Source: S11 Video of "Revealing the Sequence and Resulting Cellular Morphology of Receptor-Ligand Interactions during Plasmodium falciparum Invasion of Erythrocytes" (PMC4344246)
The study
The authors film live P. falciparum merozoites, released from rupturing schizonts, as they meet human erythrocytes, while blocking individual parasite-erythrocyte interactions one at a time.

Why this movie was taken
It shows strain 3D7 in the presence of R1, a peptide (100 µg/mL in the methods) that binds the merozoite protein AMA1 and stops it binding RON2. Fluo-4 is a calcium-sensitive dye (green, brighter when calcium rises). The caption says the parasite culture was stained; the methods describe loading erythrocytes, so which cells carry dye here is not fully clear. Brightfield and fluorescence images were taken in turn, not simultaneously. Left: brightfield, white clock. Right: green Fluo-4 image, apparently overlaid on brightfield, green clock; it is black in the last frame. The clock (h:min:s) runs from 0 to about 9 min 50 s; playback speed varies. 37°C. No scale bar.

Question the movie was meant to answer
With R1 present, what do merozoites and the erythrocytes they contact do, does erythrocyte shape change, and is there any calcium signal, where and when?

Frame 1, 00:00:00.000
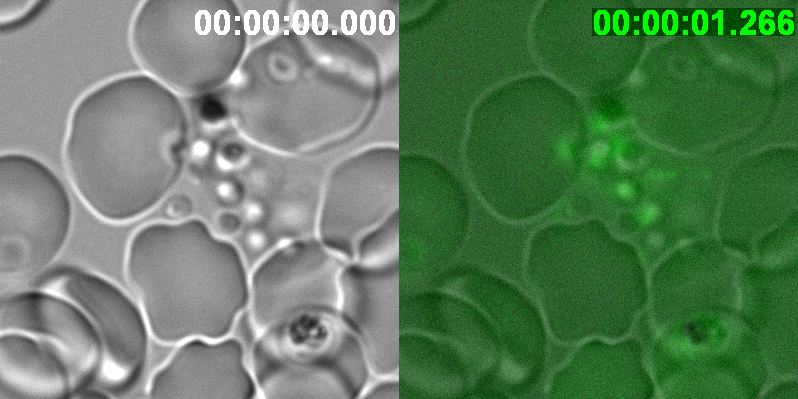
A schizont has released its merozoites, and these small, highly refractile cells now lie among uninfected erythrocytes beside a compact dark body, most likely the haemozoin left from the parent parasite's haemoglobin digestion. Normally a merozoite attaches, deforms the erythrocyte as EBA and Rh ligands bind its receptors, and turns its apical end to the membrane. Rh5 then engages basigin, which other work links to a calcium signal at the contact point. The parasite injects RON2 into the host membrane and grips it with AMA1, forming the tight junction through which its actomyosin motor drives it inside. R1 occupies AMA1's RON2-binding site, so the experiment asks which host responses survive without that grip.

One erythrocyte is already indented where a merozoite abuts it, which suggests that early, AMA1-independent contact is under way. The neighbour below has a scalloped edge near other merozoites, but whether they caused it cannot be judged from one frame. Fluo-4 is brightest over the merozoites, with a spot at the indented margin, imaged about a second later; this could be local calcium or simply dye in a parasite, while erythrocyte interiors stay dim. A separate pigmented parasite, still inside its host, also carries signal.

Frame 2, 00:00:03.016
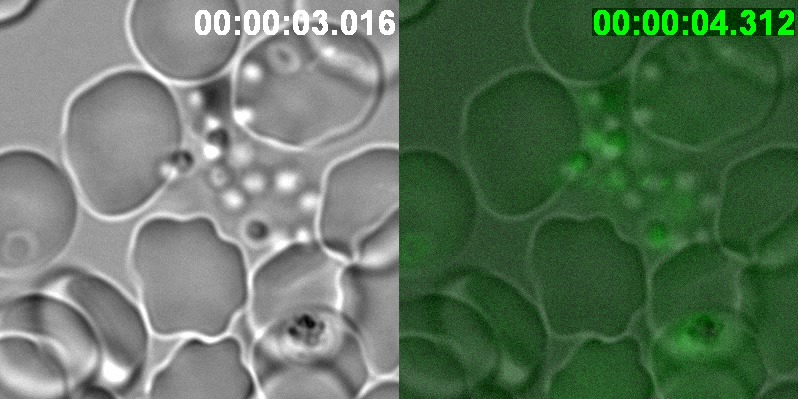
The merozoites are scattering and meeting several erythrocytes at once, as expected within seconds of egress. Merozoites cannot swim, so the spread probably combines leftover momentum from schizont rupture with Brownian motion. Within about three seconds they fill the gap between host cells. Two now sit at the lower margin of the erythrocyte that was indented, others lie at or over the edge of the one across from it, and one touches the cell on the far side. R1 evidently does not prevent this first contact, which relies on surface proteins and Rh/EBA ligands rather than AMA1.

The earlier indentation has mostly smoothed out, so it was a brief deformation or has shifted to the present contact site. The lower neighbour keeps its scalloped edge although the merozoites around it have rearranged, making a pre-existing shape more likely. Fluo-4 signal still follows individual merozoites, including the pair at the margin, and erythrocyte interiors stay dim, so there is no clear host calcium rise.

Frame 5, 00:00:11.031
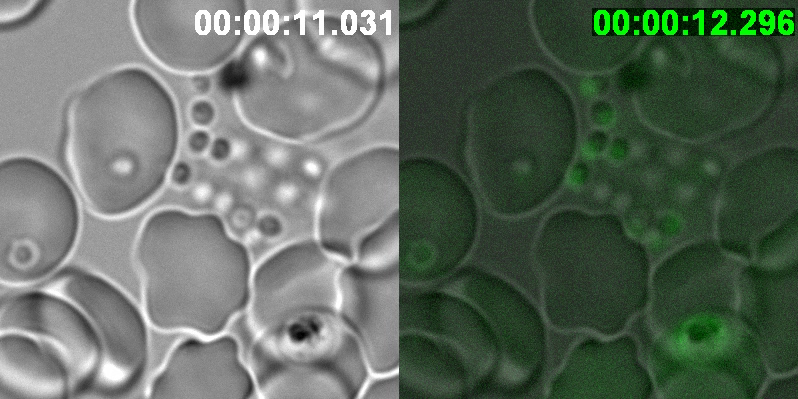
The released merozoites keep spreading, and one erythrocyte now has parasites against it while its outline changes. One merozoite stays against its margin through this interval, with several more lined up just beyond it. Another appears over its face within about three seconds and remains nearby, perhaps the second member of the earlier marginal pair. The host's outline tapers briefly below, then narrows, and by 11 s the margin away from the parasites is shallowly dented and doubled. A doubled rim is what a biconcave cell shows as it begins to tip, so tilting explains this change better than Rh/EBA-driven deformation, although pulling by attached merozoites could have started the tilt. Neither parasite has visibly entered.

The haemozoin-bearing residual body drifts onto a neighbouring erythrocyte's edge, showing that debris moves too and that displacement alone is not parasite motility.

Fluo-4 still marks merozoites, more strongly those near focus, so their brightness differences need not be calcium differences. Background fluorescence falls about threefold over these seconds, probably because dye in the medium bleaches, so the fading spot over this host need not mean falling calcium. The nearby ring-shaped parasite was already present, so it is not a new invasion.

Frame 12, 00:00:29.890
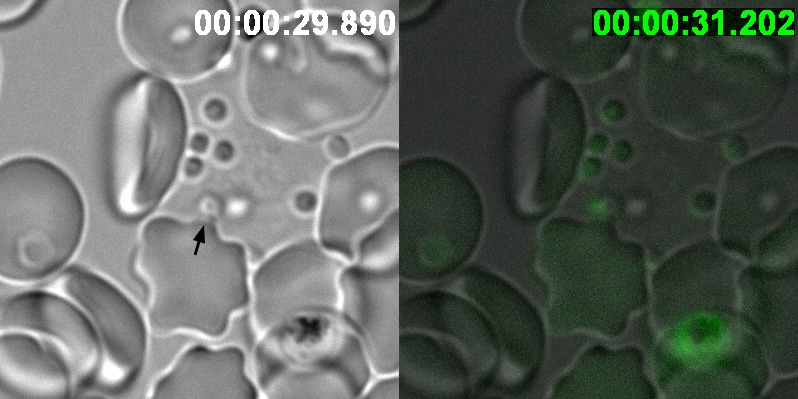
A merozoite has engaged the scalloped erythrocyte and a calcium signal follows, without visible entry. The movie marks initial contact at about 14 s and the start of deformation at about 16 s, when the parasite sits in a sharp notch in the host membrane, probably made by EBA/Rh ligands and the parasite's motor. Fluo-4 flares at this contact at about 18 and 20 s, to more than twice the level of the clustered merozoites, and by 23 s is back to theirs. From 20 s the host interior steps up by about a third while other erythrocytes keep fading, and by 30 s it is roughly one and a half times as bright as they are. This host still lies flat, so thickness cannot explain the rise. By 22 s the notch has relaxed and the parasite remains just outside, beside a small membrane bump. In other imaging the calcium flux also coincided with membrane recoil and still occurred with R1 (PMC8206130).

The host's scallops then deepen around its outline, which could be early echinocytosis, though the edge was already uneven. The far erythrocyte buckles at another contact at about 22 to 24 s, with a brief spot there, but recovers by 27 s without a cytosolic rise.

The erythrocyte beside the four clustered merozoites has tipped almost on edge, so its narrowing is tilting.

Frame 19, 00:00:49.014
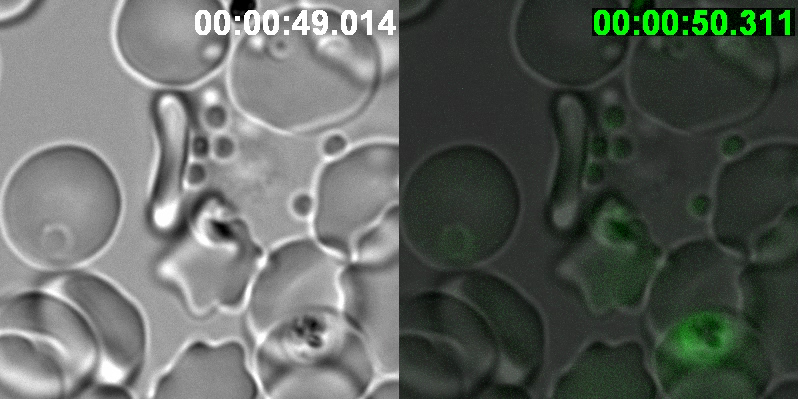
The attached merozoite now triggers a much stronger response, about 20 s after this host's first calcium signal: the scalloped erythrocyte buckles and wraps around it. Until about 35 s the parasite stays at the margin with little change. Fluo-4 flashes again beside it at about 37 s, at more than twice the level of the clustered merozoites. By 38 s the membrane has thrown up a curved fold with a fainter spot in it, and by 41 s this has closed into a deep pocket that then persists almost unchanged. In other work with R1, deformations of varying strength followed the calcium flux, and external membrane tethers sometimes wrapped the parasite (PMC8206130); this fold may be related. EBA/Rh ligands and the parasite's motor probably drive it. The fold hides the parasite, so wrapping cannot be taken as entry.

Between 38 and 41 s the host narrows abruptly and becomes thick and shaded on one side, which suggests that it tips as it folds rather than shrinks. Its points could reflect early echinocytosis or tension from the fold. Its diffuse Fluo-4 signal stays about twice that of other erythrocytes; because the rise began while the cell lay flat, a modest calcium rise is more likely than thicker, overlapping cytoplasm.

The neighbouring erythrocyte, now edge-on, shows an intact biconcave profile beside its merozoites, confirming tilting.

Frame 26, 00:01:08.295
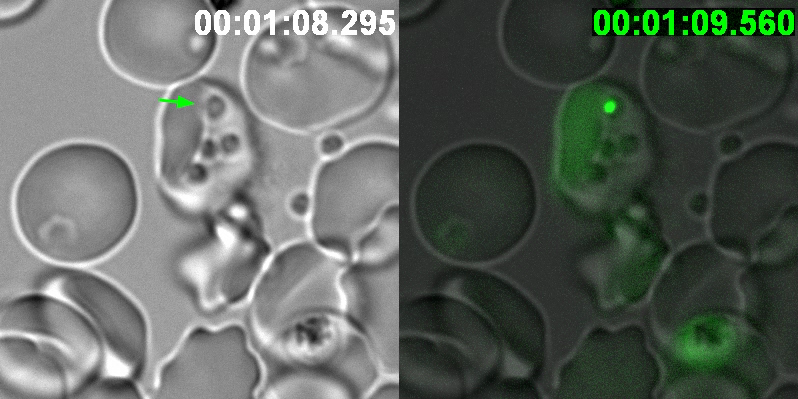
A second erythrocyte now shows a calcium signal at one merozoite's contact point, despite R1. This edge-on cell swings back face-on between about 54 and 57 s, bringing its membrane over or under the four clustered merozoites, probably by tilting as they adhere. The uppermost merozoite is marked as making initial contact at 54 s and starting deformation at 57 s, though tilting hides how much of that change is deformation. It shows only a faint Fluo-4 signal at 1:04. By 1:07 it carries an intense spot, off-centre on its body, while the host cytosol is still at baseline; by 1:09.6 the cytosol has brightened about sevenfold. Host shape barely changes over those seconds, so tilting cannot explain the rise, and the other three merozoites show no such spot.

This spot-then-spread order suggests a local opening, probably after Rh5 binds basigin. Other imaging places the spot at the merozoite's apex and proposes a pore through which host dye reaches a parasite organelle and calcium passes into the host (PMC8206130). R1 should act downstream, at AMA1–RON2. Calcium or dye passing from the parasite's own stain cannot be excluded. No entry is visible, and this host has not become spiky. The scalloped neighbour, whose fold now rearranges, showed the same order earlier with a far weaker cytosolic rise.

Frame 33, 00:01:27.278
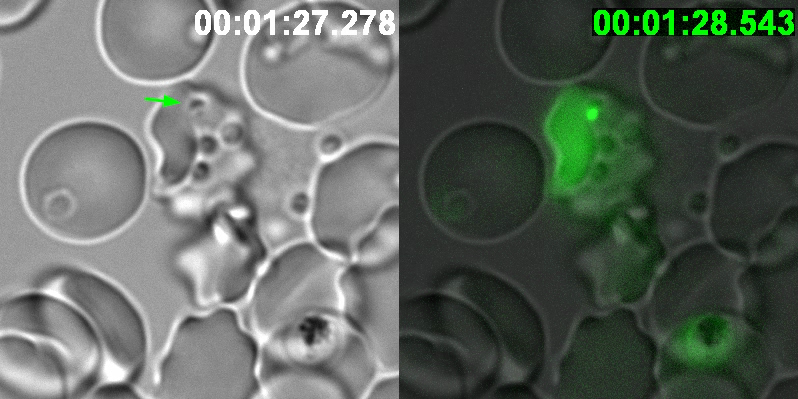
The calcium-loaded erythrocyte now begins echinocytosis, a few seconds after the local spot appeared and without visible parasite entry. Its cytosolic Fluo-4 signal more than doubles between about 1:10 and 1:18, then roughly plateaus. The movie marks "start EC", evidently the start of echinocytosis, at 1:11. By about 1:14 the free margin is denting inward, and by 1:22 to 1:27 the once-smooth outline is crumpled and knobbly.

Calcium leads shape here, but the order alone does not make it the trigger. In lattice light-sheet work with R1, echinocytosis also followed the flux without entry; it was unaffected by blocking the Gardos potassium channel and was attributed to rhoptry material released onto the host membrane (PMC8206130). Shrinkage may concentrate the dye, but the rise began earlier. The brighter side is probably thicker cytoplasm.

The marked merozoite loses its dark outline between about 1:08 and 1:14, and by 1:22 only a dark crescent remains beside the spot, while the other three stay sharp. It may have turned, moved along the optical axis or been partly covered by membrane; none of these shows entry. The spot persists, and the other three look dark against the host, so it is not ordinary merozoite staining. It may be dye and calcium at the apex or in a rhoptry connected to the host. R1 thus spares both the calcium flux and its aftermath; the scalloped neighbour remains spiky but much dimmer.

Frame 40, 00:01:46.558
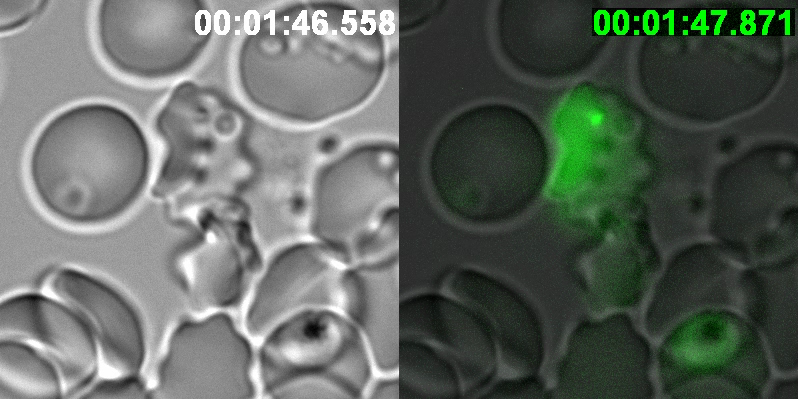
The calcium-loaded erythrocyte stays in its echinocytic state: its cytosolic Fluo-4 signal holds near its plateau, with no visible return to baseline in these 19 seconds. Calcium pumps normally clear erythrocyte calcium, so influx probably continues or the load exceeds their capacity, although shrinkage could also concentrate the dye. The membrane remains knobbly, with short projections along the side bearing the merozoites, so shape change is now slower than at its onset.

The bright spot persists about 40 seconds after it appeared, beside the dark crescent left where the marked merozoite was round. The parasite's orientation and depth are therefore unclear, and no entry can be recognised. The spot's brief softening near 1:45 accompanies a focus shift, and it is sharp again by about 1:48, so there is no evidence that calcium pulsed. Two other merozoites hold position, while the fourth shifts at the margin, suggesting looser attachment.

Next door, the established ring-stage parasite extends lobes between about 1:33 and 1:42, then rounds up, probably by amoeboid movement. Its host stays smooth and dim, arguing against a field-wide calcium effect. The scalloped cell's fold loosens slightly but persists.

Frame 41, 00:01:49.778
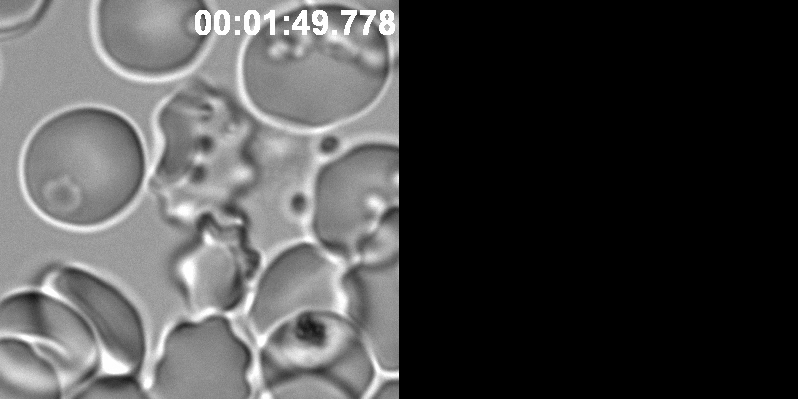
The calcium-loaded erythrocyte remains an echinocyte three seconds on, with a knobbly margin and no sign of recovery, so its altered shape outlasts the onset of the calcium rise by more than half a minute. At least two merozoites still hold position as dark bodies against it. The marked one, already reduced to a crescent, is now harder still to follow as the whole field shifts focus, so neither entry nor detachment can be read from it. Lasting attachment without visible entry fits R1 blocking the AMA1–RON2 grip, though three seconds cannot show that invasion has failed.

The scalloped neighbour keeps its fold and crenations. Two small dark bodies, probably merozoites, stay beside the far erythrocyte without indenting it. One lies at the corner that buckled briefly at about 22 to 24 s and may be the same parasite, so that contact gave only a transient deformation. The ring-stage parasite's host remains smooth.

The fluorescence panel is blank here, so it gives no calcium reading; whether the host's calcium stays high is unknown from this frame.

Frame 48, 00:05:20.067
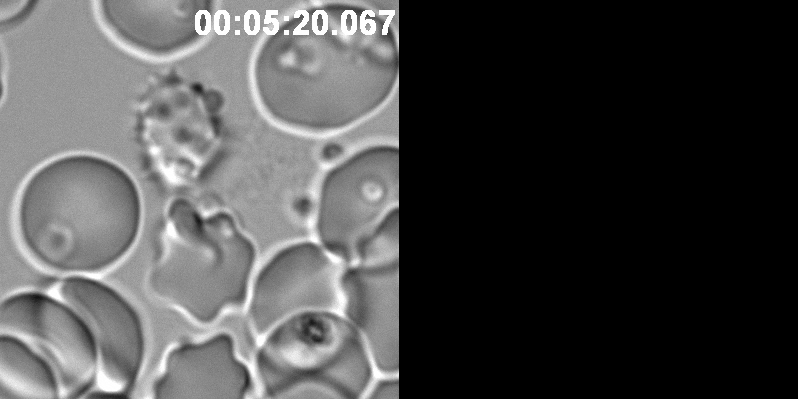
The calcium-loaded erythrocyte progresses to advanced echinocytosis without visible parasite entry. Until about 2:50 it keeps one relatively smooth side and coarse knobs; by 3:50 short, evenly spaced spicules cover it, and by 4:50 it is smaller and rounder in outline. Lipid and protein from the parasite's rhoptries, added to the host's outer membrane, probably contribute; in other work blocking Gardos-channel water loss did not prevent this shape change (PMC8206130). Rounding alone also reduces the visible area. The spicules now obscure the merozoites: rounded bodies at its margin may be attached parasites, but their fate is unclear.

The scalloped neighbour takes a different course. As the echinocyte pulls clear, it broadens abruptly between 4:20 and 4:50, exposing blunt lobes and a persistent finger-like fold. This looks largely like turning face-on, reversing the tilt it took on as it folded. It has not become a spiculated echinocyte, even though its calcium rose first.

The established ring-stage parasite switches between compact and lobed forms while its host stays smooth, so lasting infection does not itself cause spiking. The two merozoites beside the far erythrocyte barely move, and that cell, which buckled briefly in the first half minute, shows no further response.

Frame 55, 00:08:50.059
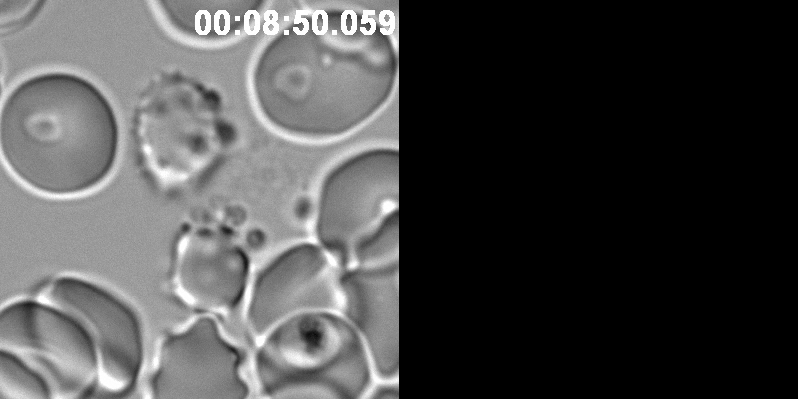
The scalloped erythrocyte now undergoes its own marked, delayed shape change, more than six minutes after its weak calcium rise. It keeps broad lobes and its finger-like fold until about 5:50, narrows by 6:20, probably by tilting again, and by 7:20 to 7:50 has lost the fold and become a compact, knobbly body that persists to 8:50. The sustained compaction suggests true late echinocytosis, probably from remodelling of its membrane and skeleton. With the fluorescence panel blank, a late calcium rise cannot be tested.

Small rounded bodies emerge along its margin, and one sits clear of it by 8:50. Some are probably merozoites the fold had hidden; the paler ones could be membrane, since R1-treated hosts in other work grew external tethers around the parasite (PMC8206130). This supports wrapping without entry, as expected if R1 blocks the AMA1 grip.

The first echinocyte stays spiculated, with no recovery. A second rounded body appears low on its flank by 7:20 and further up by 7:50. At 7:20 one merozoite near the far erythrocyte is still there but lifting out of focus, and it is gone by 7:50, so the new body more likely comes from the echinocyte's own cluster. No new ring is recognisable in either responding host, though spicules could obscure one. Established rings keep changing shape inside smooth hosts.

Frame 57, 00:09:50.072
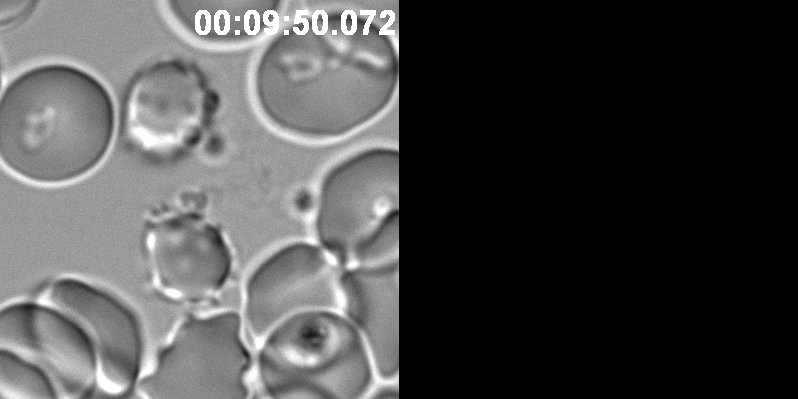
The first echinocyte shows no sign of having taken in its merozoites more than eight minutes after its calcium rise. It becomes more compact and rounded between 8:50 and 9:20, then holds that state. As it turns, a dark body previously over its face gives way to three distinct, merozoite-sized bodies on one flank; by 9:50 two still touch it and one sits just outside. These are probably members of the original cluster. With R1 blocking the AMA1–RON2 grip, attachment through EBA/Rh ligands or a membrane tether probably persists without a junction to pull against.

The second responder stays compact and knobbly. The body that sat clear of it lies back at the margin by 9:20, suggesting a tether or cell rotation. Some paler bodies there look ring-like and may be membrane blebs rather than merozoites.

Established rings become more lobed inside smooth hosts, while the lower erythrocyte, uneven since the start, is crenated without an obvious merozoite, so not all crenation is parasite-triggered. Late calcium remains unmeasured.

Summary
A *P. falciparum* merozoite normally attaches and deforms its host through EBA/Rh ligands, engages basigin with Rh5, then grips RON2 with AMA1 and drives inside. R1 should block that last grip. Here, freshly released merozoites spread onto several erythrocytes within seconds. One notched an already scalloped erythrocyte at about 0:16. Fluo-4 flared at that contact at 0:18 to 0:20, the host cytosol stepped up weakly from 0:20, and the notch relaxed by 0:22. After a second flash at 0:37 this host folded deeply around the parasite by 0:41. A second erythrocyte turned face-on beneath or above four clustered merozoites between 0:54 and 0:57. One of these merozoites gained an intense Fluo-4 spot by 1:07, and the host cytosol brightened by 1:09.6, then roughly plateaued from about 1:18. Echinocytosis was marked at 1:11. This host was crumpled by 1:27, finely spiculated by 3:50 and compact by 9:50, with merozoite-sized bodies still on its flank. The scalloped cell lost its fold and compacted between about 6:20 and 7:50. No entry was visible.

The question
The movie answers largely. With R1, merozoites attach and deform hosts, but none visibly enters (0:16–0:41; 9:50), though folds and spicules could hide entry. Two erythrocytes show a spot at one merozoite followed by a cytosolic Fluo-4 rise. It is weak in the scalloped cell (0:18–0:20, host roughly twice as bright as other erythrocytes by 0:45) and about ten times larger in the second (1:07–1:18), which then becomes a lasting echinocyte. A third, far erythrocyte only buckles, at 0:22–0:24, and recovers. An untreated film from the same study shows a similar spot, a whole-cell rise and then echinocytosis. Independent imaging also found flux and echinocytosis, but no entry, with R1 (PMC8206130). This fits a calcium flux that does not need AMA1–RON2 binding, although transfer of parasite dye or calcium remains possible. Calcium precedes echinocytosis here but is not shown to cause it; the independent work favours released rhoptry material and found no need for the Gardos channel. Fluorescence is blank from 1:49.8, so late calcium is unknown.

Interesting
1. Only one of four clustered merozoites carries the bright spot, and with R1 it persists for at least 40 s; in the one untreated film I compared, the spot was gone within about 10 s. A merozoite that cannot enter may keep an open apical connection to the host. I am sure of the persistence here, but not that R1 causes it, with one event each. Labelled rhoptries with separate parasite and host calcium reporters, over many events with and without R1 and with Rh5–basigin blockade, would test this.

2. The two responding hosts differ in size of calcium rise and in shape. The weakly loaded one folds around its parasite 20 s after its signal but compacts only minutes later; the strongly loaded one spikes within seconds. The amount of rhoptry material or calcium delivered, or dye loading, could differ. Confidence in the size difference is high, in its cause low, because tilt interferes and late calcium was unmeasured. Three-dimensional imaging of calcium and a tagged rhoptry protein together would help separate these.

3. The far erythrocyte buckles at one contact and gets no cytosolic calcium, although two merozoites then stay beside it to at least 6:50, and one remains at 9:50. Deformation may thus occur without the later Rh5-linked step. The parasites may be misoriented or spent, or that host less receptive. Confidence is low. Optical tweezers could move these merozoites to fresh erythrocytes and fresh merozoites to this host.

